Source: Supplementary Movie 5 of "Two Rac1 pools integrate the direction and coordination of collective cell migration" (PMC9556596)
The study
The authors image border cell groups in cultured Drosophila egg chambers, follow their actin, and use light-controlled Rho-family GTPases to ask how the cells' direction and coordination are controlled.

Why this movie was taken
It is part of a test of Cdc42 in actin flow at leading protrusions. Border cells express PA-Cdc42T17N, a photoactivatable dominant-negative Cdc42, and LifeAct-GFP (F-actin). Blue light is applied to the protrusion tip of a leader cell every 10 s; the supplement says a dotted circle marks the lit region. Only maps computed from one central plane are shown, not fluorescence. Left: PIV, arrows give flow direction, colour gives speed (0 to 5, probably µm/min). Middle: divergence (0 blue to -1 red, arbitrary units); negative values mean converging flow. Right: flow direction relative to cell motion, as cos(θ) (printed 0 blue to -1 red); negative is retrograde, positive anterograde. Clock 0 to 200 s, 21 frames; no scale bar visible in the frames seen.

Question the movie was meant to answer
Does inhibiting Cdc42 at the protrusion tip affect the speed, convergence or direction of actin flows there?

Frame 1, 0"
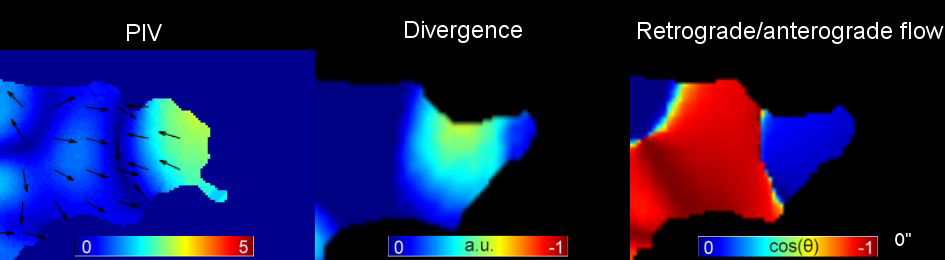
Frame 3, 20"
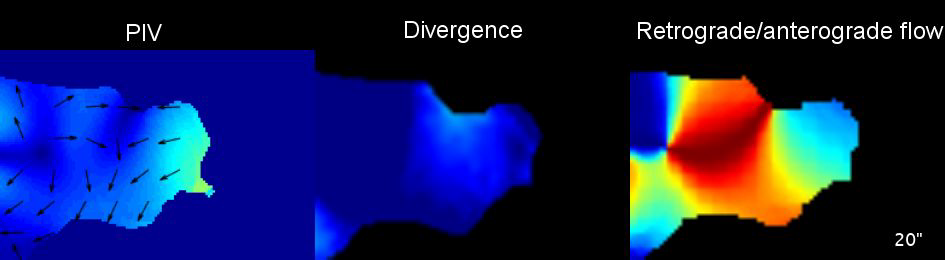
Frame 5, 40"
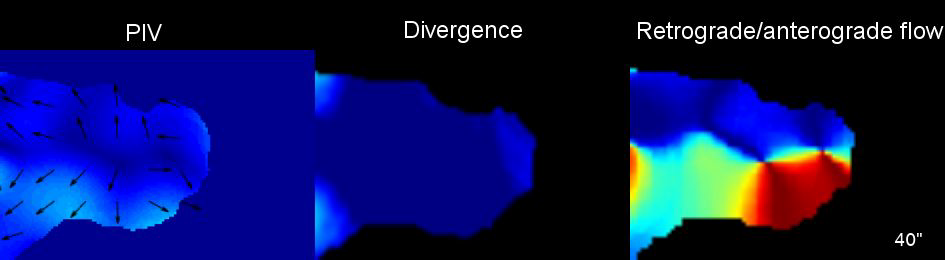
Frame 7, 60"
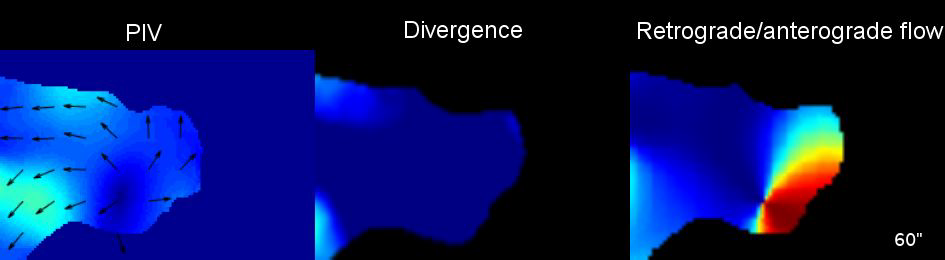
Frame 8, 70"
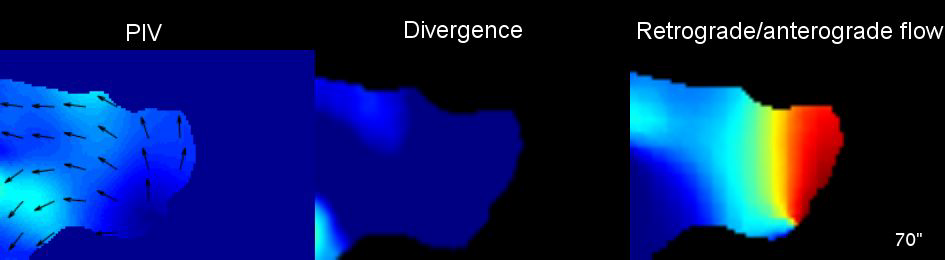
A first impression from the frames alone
Tip actin flow turns continuously in one rotational sense, nearly two full turns, rather than switching back and forth. Seen: dominant tip flow is rearward at 0", tilts toward the lower flank at 20-30", is outward and partly forward at 40", forward and toward the upper flank at 50-60", sideways to the upper flank at 70", diagonally rearward at 80-90" and rearward at 100". It then repeats the same order: rearward 110-120", tilting to the lower flank 130-140", sideways or outward 150", forward 160-170", forward and upward 180", upward and rearward 190-200". The sense is the same in both rounds and each takes about 100-120 s. The notes treat these as separate reversals, fluctuations and recoveries; one turning flow axis links them. Inference: once the contractile sink that fixes flow direction weakens, a travelling zone of contraction or assembly might circulate around the protrusion's rim. Equally, a small orbiting motion of the cell or sample could add a rotating vector to the flow. Fewer than two cycles in one cell, so periodicity is not established.

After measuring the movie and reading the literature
Averaged tip actin flow turns one way
In one fly border cell with Cdc42 switched off at its tip, the average direction of actin flow turns steadily one way for almost two turns, but the upper and lower tip share only the second, incomplete turn, and slow in-and-out and sideways motion could produce it.

Two tests that matter cannot be run: no second Cdc42-inhibited cell and no raw fluorescence are supplied. Everything below concerns one cell, and the mechanism is untested.

The first reader saw tip actin flow turn in one sense for nearly two turns. I recovered the arrows from the velocity maps and checked them against the direction panel. For the tip average the statement holds: 20 of 20 steps are counter-clockwise, 671 degrees in 200 s, and another tip boundary gives 1.93 turns.

The average hides a difference. In the first 100 s only the lower tip goes round (+1.07 turns); the upper tip swings clockwise and returns (net +0.01). They part around 40 s, when flow diverges from a point inside the tip and net speed is 0.19 um/min. Averaging across that point makes the first "turn". In the second 100 s both turn together, but by only 0.80-0.86 turn. So none of the two turns is a full turn shared by the whole tip.

The base shows no consistent turning. Subtracting it leaves 1.64 turns, which speaks against an orbiting sample, though one step of 158 degrees at very low speed is nearly ambiguous. Forward and rearward flow follows advance and retraction of the outline (r=0.57), so tip movement may contribute; sideways flow does not (r=0.19).

Two slow fluctuations of about 115 s, some 73 degrees out of phase, trace an ellipse and so turn one way. Shuffling their phases gave equal turning in 43% of trials. Against this plain reading, unstructured smoothed noise gave comparable one-way turning in only 0.2-0.6%; that figure is post hoc. The method smooths over 1.2 um and 10 s, about one arrow spacing, so neighbouring arrows and frames are not independent.

Neither of the two other cells measured winds: Cdc42-activated 0.09 turns, wild type 0.24. The activated tip is also often slow and swings over 222 degrees, so weak flow alone does not guarantee winding. That inhibition frees the direction by weakening rearward bias is my inference, in line with Fig. 6.

The paper reports speed, direction ratios and convergence and pools angles without time order. I found no mention of rotation in what I read. Related edge waves in other cells appeared as abstracts only. What is left as new is small: the time order of tip angle in one cell, with one partial coherent turn. Ordinary fluctuation is the best account; a circulating zone is poorly supported.

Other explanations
1) Travelling zone of assembly or contraction round the rim (about 6%). For: second turn shared across the tip, 0.80-0.86 turn. Against: upper tip shows no first turn; the divergence panel, seen by eye only and clipped for positive values, shows no evident travelling sink. Not testable without fluorescence.
2) Orbiting sample, local tip sway or out-of-plane motion (about 15%). For: u follows the outline, 0.57; v at tip and base correlate, 0.45; single plane with focus variation acknowledged. Against a whole-view orbit: base does not rotate, u at tip and base 0.05, and 1.64 turns remain after base subtraction, though with one near-ambiguous 158 deg step. Local sway is not excluded.
3) A source point crossing the tip so that averaging creates winding (about 10% as the main cause; best account of the first turn). For: opposite swings of upper and lower rows around 40 s. Against as a full account: the second turn occurs in both rows.
4) PIV noise alone (about 4%). For: flows of 0.2-0.9 um/min are only about 0.03-0.15 um per 10 s with pixel-by-pixel search. Against: high coherence, and agreement of u with the outline.

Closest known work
Nearest paper opened: PMC9556596 (the source). Same movie: slower, less retrograde, less convergent flow under Cdc42 inhibition. Left as new: only the time order of the tip angle in one cell.
Not opened, abstracts only, so leads: PMC7380942 (periodic Rac/Rho waves at cell edges; oscillation, other cell, no tip-flow rotation stated). PMC3914813 (protrusions travelling along the perimeter; shape, not flow angle). PMC4289068 (circular dorsal ruffles with periodic cycles and spirals; other structure). PMC5783953 (theory of actomyosin oscillation and travelling fronts). A title search for the earlier haemocyte actin-flow paper did not return it.

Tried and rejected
Two full whole-tip turns: rejected, because the upper tip nets +0.01 in the first 100 s and the second turn stops at 0.80-0.86. Whole-view orbit: made less likely, not excluded, by base subtraction. Arrow misreading: checked by overlay and cosine panel. Pure smoothed noise: rarely reproduces the winding (0.2-0.6%), but the region and statistic were chosen after seeing it; phase surrogates readily do. Edge speeds in a check used 29 px/um; about 23 is better, correlations unchanged. An attempt to read native pixel size from outline steps was uninformative. Outline edge values in the other movies are unreliable and unused.

